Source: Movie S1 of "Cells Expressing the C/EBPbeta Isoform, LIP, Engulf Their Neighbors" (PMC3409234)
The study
The authors force expression of LIP, a short isoform of the transcription factor C/EBPbeta, in the human breast cancer cell line MDA-MB-468 and examine how the expressing cells behave and how they interact with neighbouring cells.

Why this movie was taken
To watch living, matrix-attached cells in a mixed culture. Cells infected with Ad-LIP adenovirus are GFP positive (green). Uninfected MDA-MB-468 cells were labelled with CellTracker orange dye (apparently the red in the frames). The two were mixed 1:3 (LIP : labelled) and plated on coverglass-bottom dishes. Single panel, Zeiss LSM 510 inverted confocal, 20x objective, 37°C, 5% CO2. Filming began 36 h after mixing; the caption gives one image every 4 min for 12 h. No clock or scale bar is visible in the supplied frames, and the file holds more distinct frames (about 336) than that timing predicts, so time per frame is unsure. A white box marks an area; the paper does not explain it.

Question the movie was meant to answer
How do the green LIP-expressing cells and the labelled uninfected cells behave towards each other over time?

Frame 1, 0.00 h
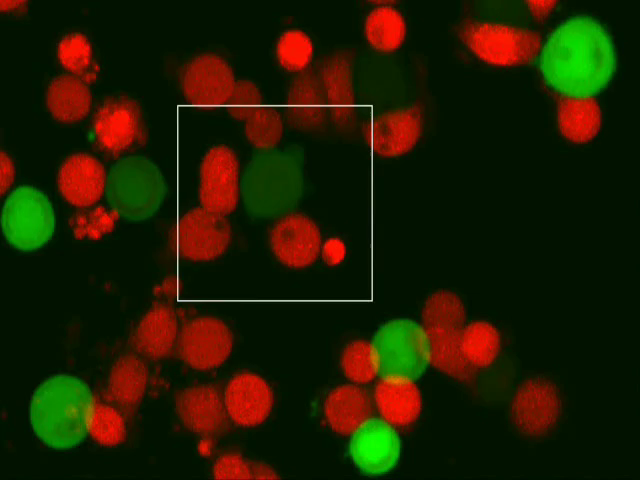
The experiment tests whether changing one cell's transcription programme alters how it treats its neighbours. LIP keeps the DNA-binding and dimerization domains of C/EBPbeta but lacks most of its activating region, so it generally opposes the longer isoforms. MDA-MB-468 cells are epithelial-derived, triple-negative breast cancer cells that normally attach to the matrix and to each other. Here GFP identifies Ad-LIP-infected cells but does not measure LIP itself, while CellTracker fills the cytoplasm of uninfected cells and so traces their bodies and fragments.

At 36 h after mixing, the two populations already touch in small clusters. GFP brightness varies widely, probably because cells differ in viral dose and expression, and several GFP-positive cells are larger than their mostly rounded neighbours. Some carry dark, vacuole-like areas. Some labelled cells look unhealthy: beside a dim GFP-positive cell, CellTracker sits in a cluster of small beads resembling apoptotic fragments, and a nearby labelled cell has a ragged margin. Nothing yet shows that LIP cells caused this damage.

Where the signals overlap at contacts, a labelled cell could be indenting a GFP-positive cell or simply lying above or below it. The coming frames can test whether these contacts remain adhesions, separate, or progress to killing or engulfment.

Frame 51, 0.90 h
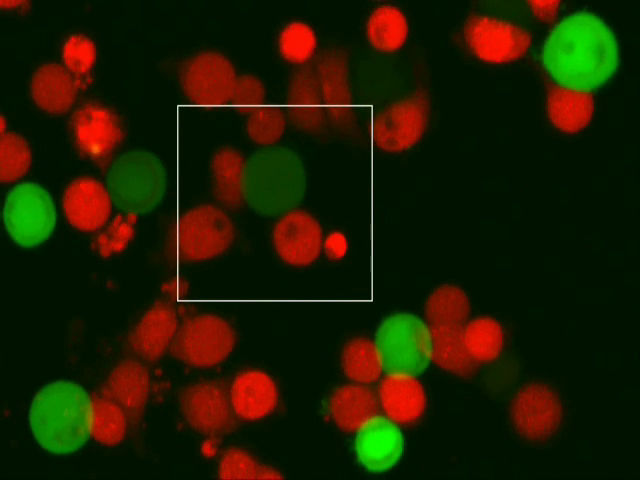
Contact between a LIP-expressing cell and a labelled neighbour is tightening in the boxed area, but nothing has been engulfed. The elongated labelled cell, at first separated from the dim GFP-positive cell, fades and blurs, then partly recovers against its side. That recovery suggests it left the focal plane and returned, rather than leaking CellTracker. Meanwhile the GFP-positive cell loses its ragged projections and becomes smooth and round, probably by retracting blebs or protrusions as cortical actomyosin tension evens out. Which cell drives the approach is unclear.

The bead-like fragments keep to the lower margin of the rounded labelled cell that lies beside the other dim GFP-positive cell, and swing toward the GFP-positive cell. They may be blebs of that labelled cell or fragments stuck to it; none is taken up. The ragged labelled cell compacts, and a small GFP-positive particle that lay outside it now overlaps it. This could be debris from an infected cell sticking to it or entering it; a single optical plane cannot tell. Most other mixed contacts persist, which favours adhesion over brief collisions so far.

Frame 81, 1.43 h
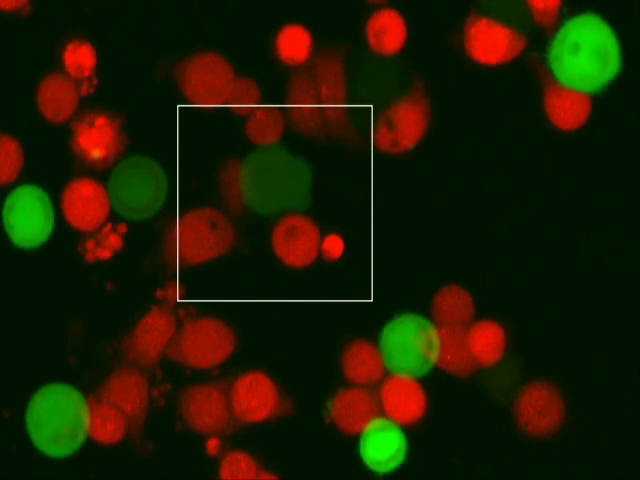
The boxed LIP-expressing cell is still remodelling its surface against its neighbour, but the contact is reversible. The labelled cell first dims to a crescent overlapping the GFP-positive cell, then partly reappears beside it as the GFP-positive cell shifts away and pushes out broad lobes on its free side. This is probably actomyosin-driven blebbing or protrusion, so the smooth, round state seen earlier was temporary. The labelled cell probably slipped partly beneath or above its partner. An engulfed cell can be released, so reversal alone does not settle this, but no GFP-poor pocket is resolved around the crescent.

The ragged labelled cell extends a looped process to the other dim GFP-positive cell, then withdraws it and rounds up, so uninfected cells can also initiate contact. Its GFP-positive particle travels with it, consistent with attachment or uptake. The bead-like fragments drift slightly from the GFP-positive cell but stay with the rounded labelled cell, as its own blebs would.

In the lower cluster, overlap between a GFP-positive cell and its labelled neighbour widens into a curved band, which could be indentation or stacking.

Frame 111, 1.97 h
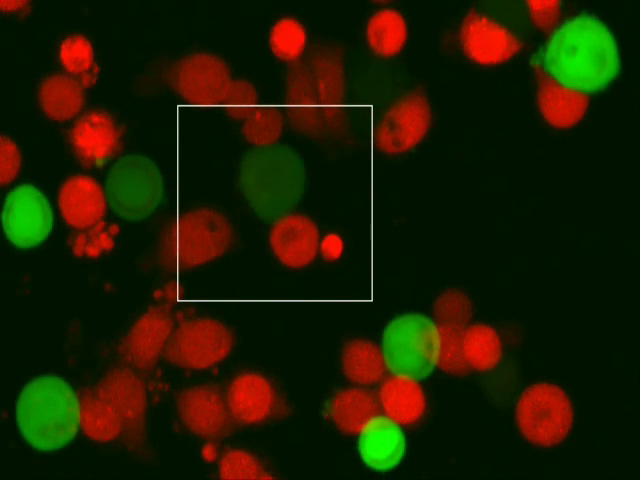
The boxed LIP-expressing cell spreads across its labelled neighbour, then pulls itself together, and the neighbour is no longer visible as a separate body. First, broad GFP-positive lobes extend over the labelled cell's former position and enlarge the cell's outline by about a quarter, leaving only a faint patch of CellTracker within the GFP. By the next image, about 16 min later on the label scale, the lobes are gone and a smooth, compact cell tapers onto the rounded labelled cell below. Actin-driven spreading followed by actomyosin contraction would probably explain this sequence. It fits enclosure better than the earlier contact did, but the CellTracker inside is too weak to show a swallowed cell, and GFP is not thinned over it as it would be around a vacuole. The neighbour may simply have left the focal plane.

The GFP-positive particle moves from over the ragged labelled cell to its edge, which favours surface attachment over uptake. At the upper right, a bright GFP-positive cell puts out small blebs beside its labelled neighbour. The curved overlap in the lower cluster persists without advancing, as expected of stable indentation or stacking.

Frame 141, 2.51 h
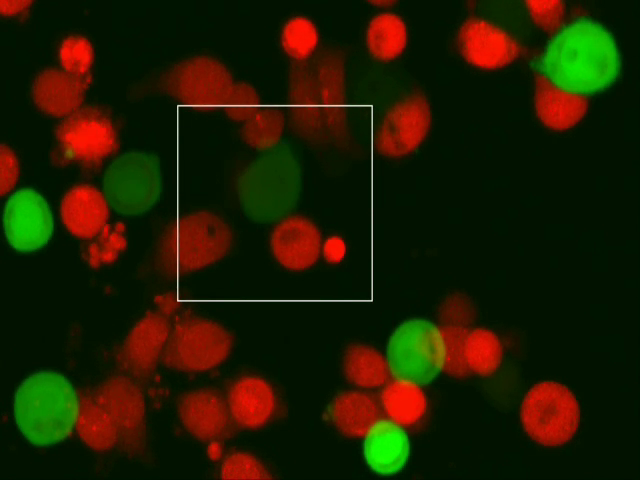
The boxed LIP-expressing cell has not visibly captured its missing neighbour. A labelled body reappears mid-interval, wedged between the GFP-positive cell and the large labelled cell, with its CellTracker intact and outside the GFP. It is probably the same cell, though a lobe of the large cell is possible. By the next image, about 16 min later on the label scale, it is gone again, leaving only a faint haze at the GFP-positive cell's margin. A loosely attached cell moving through the focal plane would explain this, but images this far apart could also miss a brief uptake, so the second loss leaves enclosure open.

Meanwhile the GFP-positive cell pushes a lobe over the rounded labelled cell below, withdraws it, and extends instead over the labelled cell above, suggesting cortical protrusions that switch sides.

At the upper right, a GFP-positive cell's small blebs give way to a tapered process pointing toward a labelled cell, probably actin-based. The ragged labelled cell broadens while its GFP-positive particle crosses to the opposite edge, supporting surface attachment. The lower cluster's overlap persists, slightly wider.

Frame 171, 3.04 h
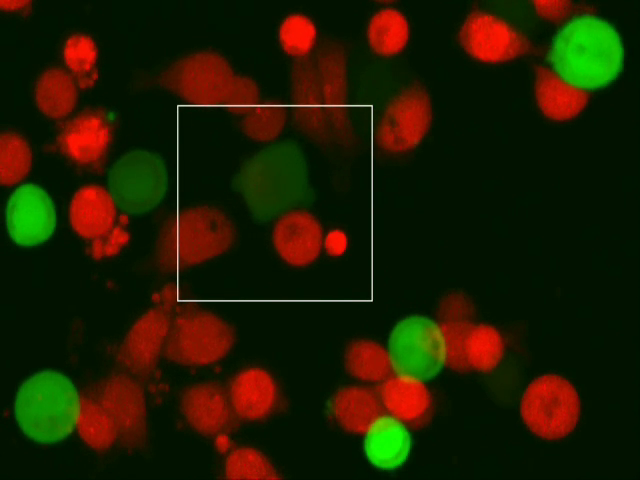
The boxed LIP-expressing cell is still probing around itself and has enclosed nothing that can be recognised. It changes from a smooth oval to an angular cell with lobes on opposite sides, including one over the rounded labelled cell below. The lobes then partly draw in, leaving blunt corners. Alternating actin-driven protrusion and actomyosin retraction would explain this. A faint CellTracker tint now lies within its GFP outline, on the side where the missing neighbour last appeared. That neighbour could be stacked out of focus against it, or the cell may have taken up some dye or debris; no bounded cell body is visible, and GFP is hardly reduced across the tint, which favours stacking.

The ragged labelled cell compacts, then pushes out a spiky margin. Its GFP-positive particle, over the cell body earlier, now sits outside the opposite edge, again favouring loose surface attachment, if it is the same particle.

At the upper right, the GFP-positive cell withdraws its tapered process and rounds up without detaching from the labelled cell below. The lower cluster's overlap does not advance.

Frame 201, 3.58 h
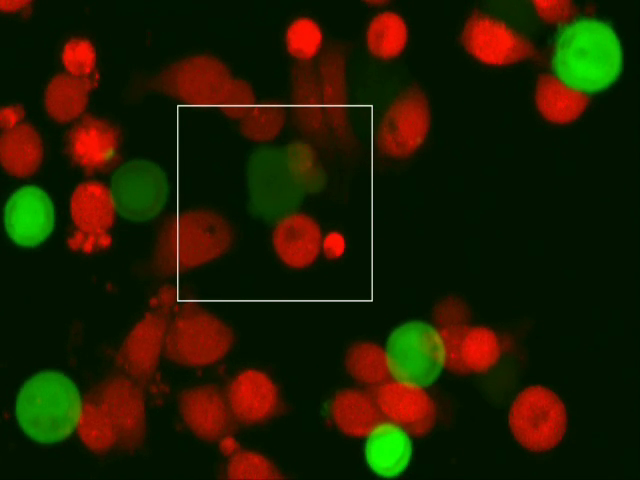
The boxed LIP-expressing cell now overlaps a bounded CellTracker-positive body, which reopens the question of engulfment. It first spreads into a star of lobes with a tint near its top; in the next image it is more compact, and a two-lobed body carrying both signals has appeared at its upper margin, toward the elongated labelled cells. A labelled cell or fragment may have been wrapped or taken up by an actin-driven lobe. It could equally lie above or below the GFP-positive cell: GFP is almost as strong over the body as elsewhere in the cell, with no GFP-free pocket, which favours overlap. Its link to the missing neighbour is unproven, and one image cannot show whether it stays.

The bead cluster swings beneath the adjacent labelled cell and fringes its margin, so the beads probably belong to that cell as blebs, or stick to it. This labelled cell also presses against the dim GFP-positive cell without entering it. The GFP-positive particle slides around the ragged cell, still fitting surface attachment.

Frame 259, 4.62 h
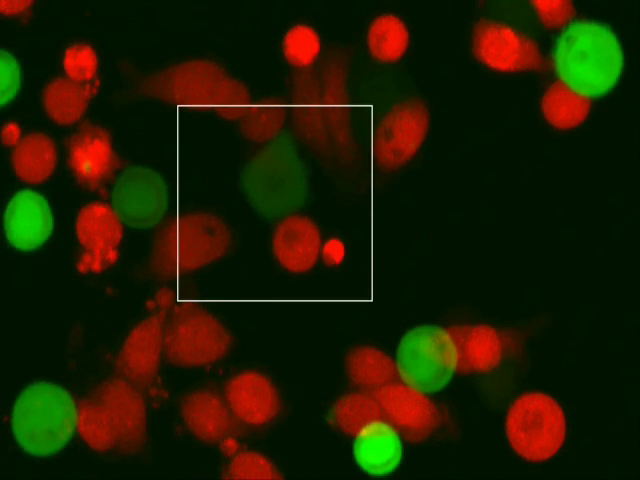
The boxed LIP-expressing cell has not kept the two-signal body it overlapped, so that contact did not become a visibly retained engulfed cell. The body first fades to a single rounded patch just inside the cell's upper margin near 3.8 h, then is gone by about 4.1 h, when the cell has thrown out several lobes. Later, the cell tapers toward the labelled cell above, probably by actin-driven extension. The lost body may have slid off or left the focal plane; the patch's brief inward position keeps uptake followed by breakdown possible, but no fragments or lasting gain in CellTracker support it, and GFP was not thinned over it.

At the upper right, the GFP-positive cell grows fine spikes, then becomes smooth again, so its cortex is also active. The ragged labelled cell extends a process toward the dim GFP-positive cell, while its GFP-positive particle moves from the edge to within its outline, leaving uptake possible again. The beads remain with their labelled cell.

In the lower cluster, the bright GFP-positive cell widens its existing overlap with the labelled cell above it, through stacking or indentation.

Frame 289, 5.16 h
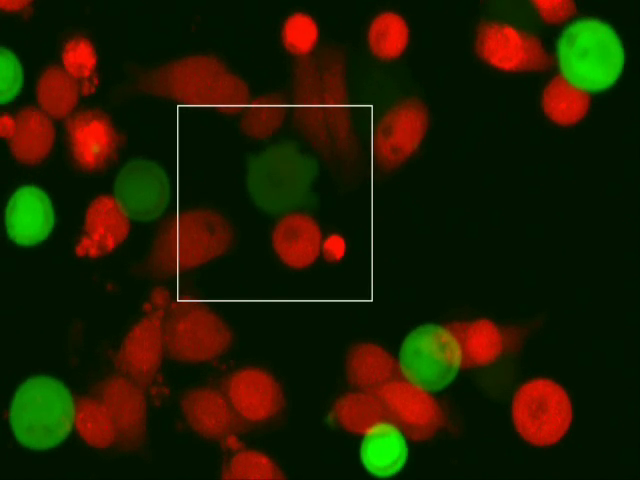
The boxed LIP-expressing cell gives up its reach toward the labelled cell above and switches to protruding around much of its margin. The taper persists for most of the interval, then gives way in the last image to a scalloped edge of small lobes, including some beside the rounded labelled cell below. Its hold on the upper cell was probably weak, and retraction was probably followed by blebbing or short actin-driven lobes; GFP alone cannot separate these. No bounded CellTracker-positive body lies within it, so there is still no sign of the earlier two-signal body being retained.

The ragged labelled cell likewise withdraws its process from near the dim GFP-positive cell and rounds up. Its GFP-positive particle sits at its edge, then overlaps its centre again, so surface attachment fits better than the uptake I reopened last time. The bead-bearing cell still presses against the dim GFP-positive cell without entering it.

In the lower cluster, the bright GFP-positive cell's overlap narrows, favouring reversible stacking there. In the other mixed overlap, the patchiness comes from a dark vacuole in the tip of the labelled neighbour, whose CellTracker runs on unbroken outside the GFP. The tip overlies or indents its partner and has not been cut off inside it.

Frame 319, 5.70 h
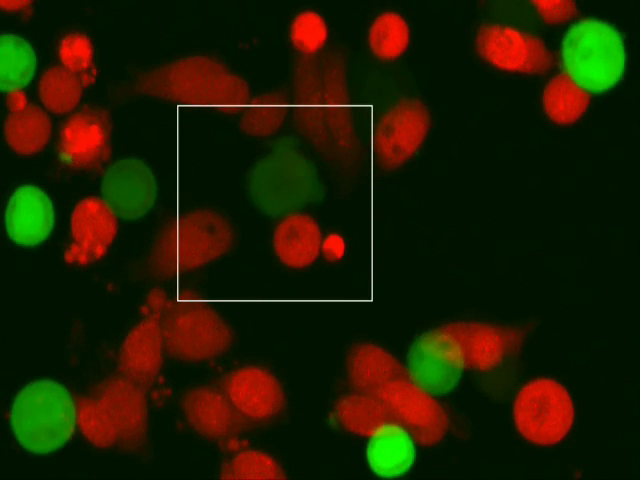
The boxed LIP-expressing cell is probing its surroundings again and still shows no captured cell. It first takes an angular, lobed outline, with a lobe beside the rounded labelled cell below, then rounds its flanks and sends a blunt, probably actin-driven process back toward the labelled cell above. No bounded CellTracker-positive body lies within its GFP.

The dim GFP-positive cell and the bead-bearing labelled cell move the same way together while a nearby bright GFP-positive cell stays put, so this pair is probably adherent; their overlap stays slight, which argues against engulfment. The ragged cell broadens and becomes spiky again, its GFP-positive particle now at the lower edge, still fitting surface attachment.

In the lower cluster, the labelled cell elongates and lies across the GFP-positive cell. The overlap continues into its body and contains that cell's own vacuole, favouring stacking or a shallow indentation over a swallowed cell.

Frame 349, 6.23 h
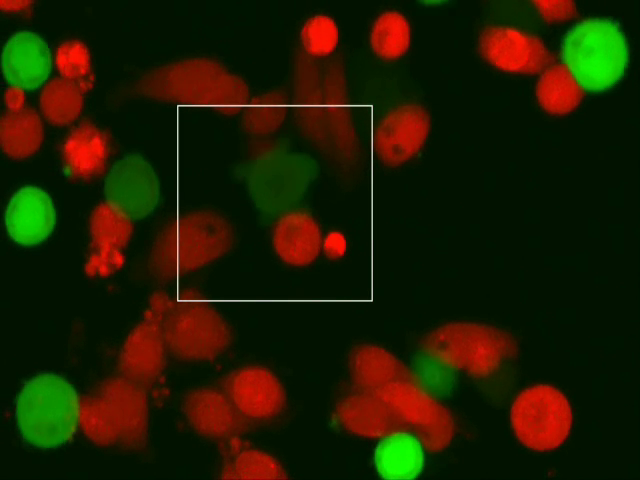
The boxed LIP-expressing cell keeps redirecting its protrusions without visibly capturing a neighbour. It first stretches into a tall, angular body between the labelled cells above and the rounded one below. By the next image it has pulled in and pushed lobes out to both sides, probably through actin-driven extension and actomyosin retraction. At that switch, a faint CellTracker-positive patch appears against its upper margin. This could be the missing neighbour returning to focus or a process from the labelled cell above, but it lies mostly outside the GFP.

The bead-bearing cell narrows as its beads become more prominent, which suggests continued blebbing or early apoptotic fragmentation, though rotation could look similar. The dim GFP-positive cell remains attached to it, with only a thin overlap.

In the lower cluster, the labelled cell retracts its pointed tail and broadens, while the GFP-positive cell beneath it dims, shrinks in outline and loses most of its overlap. The labelled cell's tip, with its vacuole intact, now lies outside the GFP, so it was never cut off inside. The GFP-positive cell is probably slipping out of the focal plane. The ragged cell stays spiky, with its GFP-positive particle still at the edge.

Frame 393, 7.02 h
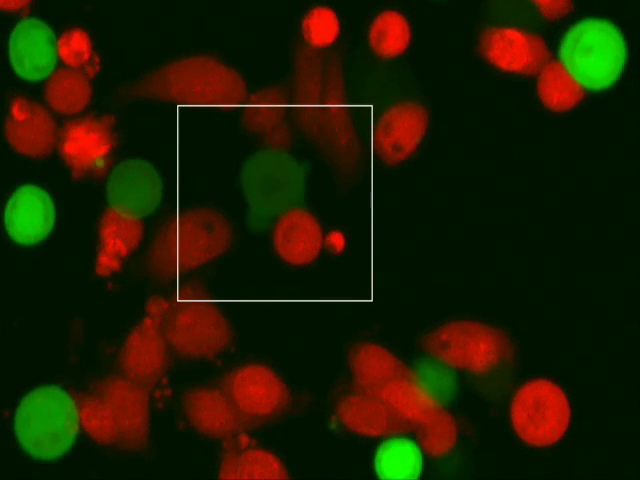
The boxed LIP-expressing cell draws in its side lobes and sends a blunt foot beside the rounded labelled cell, probably by actin-driven extension. The CellTracker-positive patch at its upper margin weakens mid-interval, then returns as a bounded body linked to the labelled cell above. It touches the GFP-positive cell from outside, so it is an adjoining cell or process, not captured material.

Two uninfected cells at the far left show that overlap does not need LIP. A small bright labelled body with a darker centre moves from beside a larger cell to within its outline, back to its edge, and partly within it again. These reversals fit stacking or a shallow indentation better than wrapping.

The ragged cell broadens while its GFP-positive particle crosses from one edge to the other, as surface debris would. The bead-bearing cell gathers its beads into a tapered end, favouring blebs or rotation over shed fragments. In the lower cluster, the dim GFP-positive cell brightens and comes to overlap the labelled cells on its other flank, supporting reversible stacking.

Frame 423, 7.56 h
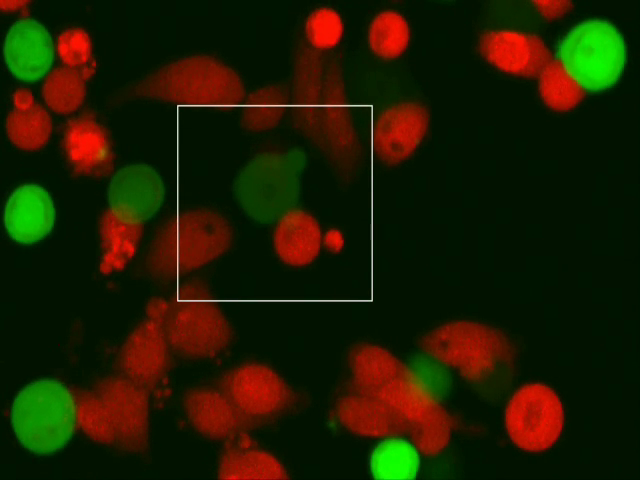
The far-left pair of uninfected cells separates again: the small labelled body slides from within its larger neighbour's outline to the edge, then stands outside as a round body still touching it. Stacking or a shallow indentation at a lasting contact fits this best.

The boxed LIP-expressing cell again changes where it protrudes. It withdraws its foot and holds a lobe on the opposite flank, then rounds up and pushes out a smooth knob toward the elongated labelled cells. The knob's shape suggests a pressure-driven bleb, although actin cannot be seen. The labelled cell above draws back into an oval, leaving only a faint CellTracker haze at the GFP-positive cell's upper margin, probably out-of-focus material; no enclosed body is resolved.

The ragged cell shortens its spikes as its GFP-positive particle moves from the edge to within its outline, again without proving uptake. The bead-bearing cell stays attached to the dim GFP-positive cell, and their overlap grows from about 10% to 16% of the GFP outline, so it is sliding further across or into its partner while most of it stays outside.

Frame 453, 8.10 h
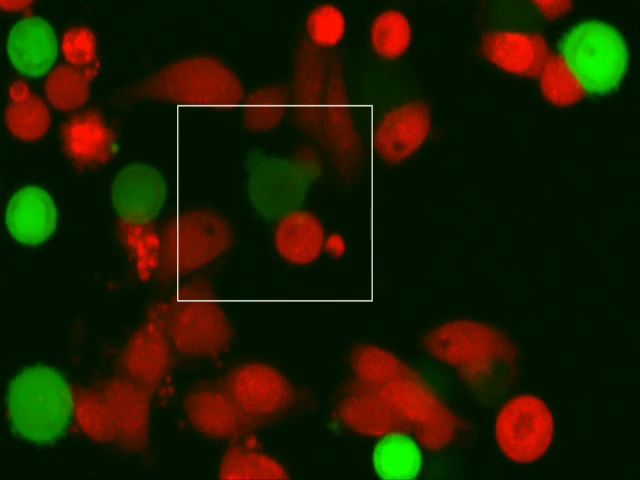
The boxed LIP-expressing cell overlaps labelled material again, but the two separate rather than completing an engulfment. By 7.84 h its knob coincides with a rounded, two-signal body while a foot extends beside the rounded labelled cell below. The foot then withdraws, a lobe persists on the upper flank, and the body resolves into a GFP-positive lobe with a CellTracker-positive patch just outside it. Stacking or brief wrapping of a neighbour or its process would fit; the earlier two-signal body may have been similar.

The ragged cell's GFP-positive particle moves from within its outline to its outer edge, favouring surface attachment again. The bead-bearing cell swings its beads toward the large labelled cell while staying adherent to the dim GFP-positive cell, without deeper overlap. Bright GFP-positive cells at the lower left and upper right grow fine spikes, probably actin-based or retraction fibres.

In the lower cluster, the dim GFP-positive cell nearly disappears behind the labelled cells, probably by leaving focus. At its right, a labelled cell pushes a blunt lobe across a very faint GFP-positive body; here the uninfected cell is visibly the one extending over its partner.

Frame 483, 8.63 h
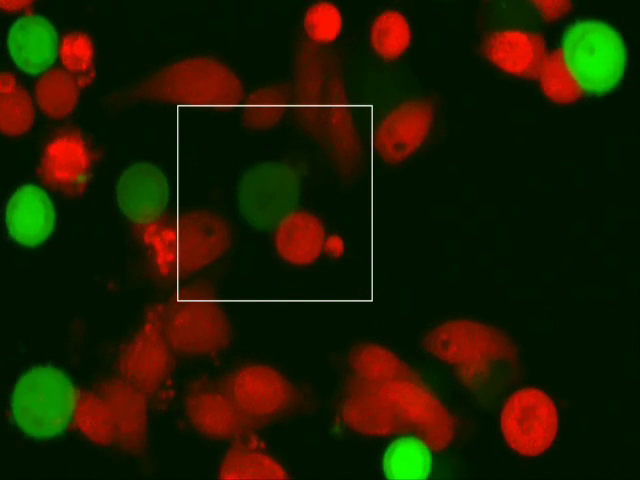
The boxed LIP-expressing cell abandons its latest reach and rounds up, again without a captured neighbour. It first broadens and keeps a lobe pointing toward the elongated labelled cells, while the CellTracker-positive patch beside that lobe fades. Then, in a single step, it becomes a smooth disc and leaves only a faint haze where the lobe had been. Cortical actomyosin tension, perhaps with weakened matrix adhesion, would probably explain the rounding. No bounded CellTracker-positive body enters the disc, so the patch more likely withdrew or left focus than was internalised. Contact with the rounded labelled cell below survives, still without deeper overlap.

The ragged cell broadens into coarse knobs, then compacts at about the same step, and its GFP-positive particle passes from outside the margin to just within it; surface attachment still fits. The bead-bearing cell swings its beads against the large labelled cell while staying joined to the dim GFP-positive cell, so it is probably pivoting about that adhesion. The lower cluster's contacts hold.

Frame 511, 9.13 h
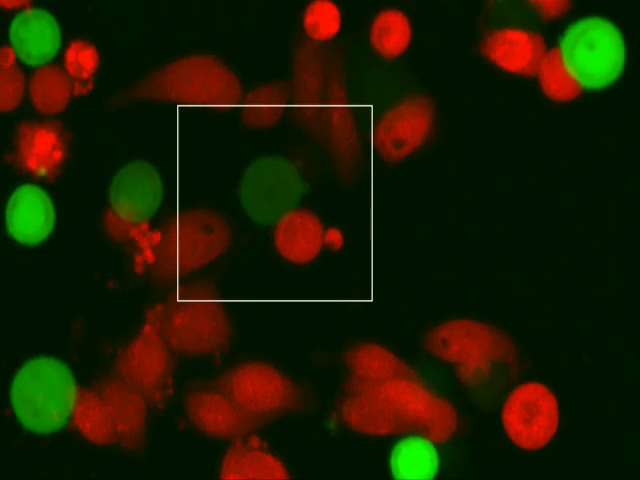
The dim LIP-expressing cell outside the box keeps hold of the bead-bearing cell while that cell comes away from its large uninfected neighbour. The bead-bearing cell first shows more of a smooth body beneath the GFP-positive cell. By the next image the pair has shifted away together and a narrow gap opens beside the large cell, leaving the beads nearer the middle. The mixed adhesion therefore outlasts this shift, although one small displacement cannot rank the two contacts' strength. The smooth body now overlaps the GFP-positive cell's lower margin more than before, by stacking or indentation, but most of it stays outside, so this is not engulfment. The persistent beads still fit blebbing or early apoptosis.

The boxed LIP-expressing cell stays rounded, ending with only a small knob on its free flank, probably a bleb, so its probing has quietened. The faint CellTracker patch returns just outside its upper margin, and contact with the rounded labelled cell holds.

The ragged cell extends spikes, then draws in most of them while shifting nearer a bright GFP-positive cell; its GFP-positive particle moves outside, then back over its edge, still fitting surface attachment.

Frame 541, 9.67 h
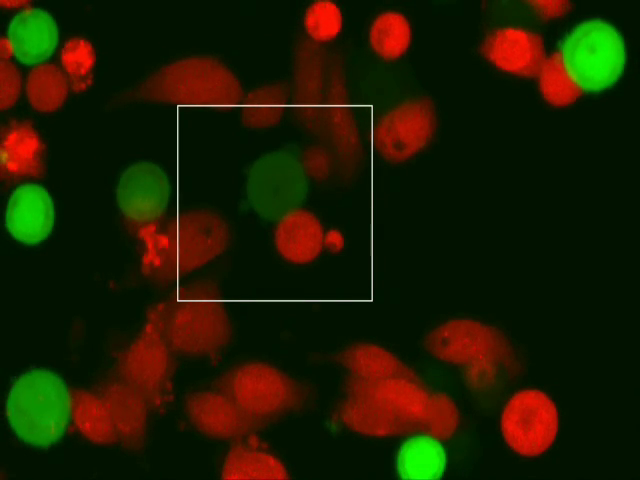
The dim LIP-expressing cell outside the box and its bead-bearing partner are now more deeply overlapped, making this pair a stronger candidate for engulfment. By about 9.4 h CellTracker already tints nearly a quarter of the GFP outline while part of the smooth body still shows beside it. In the last image, almost none of the body remains outside, and a tinted cap fills the lower part of the GFP outline. The partner may be pushing in or being wrapped, but rolling above or below the GFP-positive cell would look the same. No closed border surrounds it and GFP is not thinned across the cap, which favours stacking. The beads stay outside, brighten and swing back against the large labelled cell, so that separation was temporary.

The boxed LIP-expressing cell stays round with only small bleb-like knobs. A labelled body beside it sharpens into a bounded disc touching its outer margin, probably the earlier neighbour returning to focus uncaptured.

The ragged cell moves away from the pair, its GFP-positive particle still shifting along its edge.

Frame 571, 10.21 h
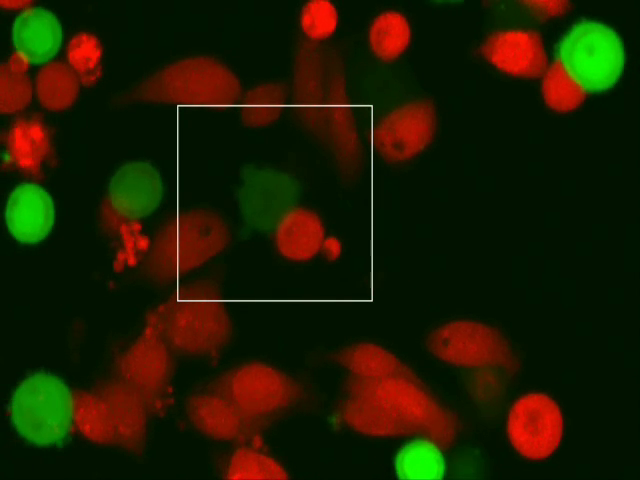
The dim LIP-expressing cell outside the box has not engulfed its bead-bearing partner. By 9.96 h the partner's smooth body is largely outside again, on the lower flank away from the large labelled cell, with only a narrow tinted overlap. The pair has shifted together, reopening the gap beside the large cell. Rolling around a persistent adhesion explains this better than the wrapping I considered last time.

The boxed LIP-expressing cell resumes probing: broad lobes form by 9.96 h, and the next image shows a dimmer, scalloped cell against the rounded labelled neighbour, probably after actomyosin contraction. The small disc beside it disappears without a bounded body appearing inside.

At the upper left, a small labelled body slides around a GFP-positive cell's lower margin, still slightly overlapping it. At the lower right, a labelled cell draws back the lobe it had laid over a faint GFP-positive body, but a CellTracker patch remains within that body. GFP is not thinned across the patch, so a piece left lying on it fits at least as well as uptake. In the lower cluster, a second GFP-positive cell beside the bright one sharpens, then blurs again, so cells there do move in and out of focus. The ragged cell's GFP-positive particle stays at its edge.

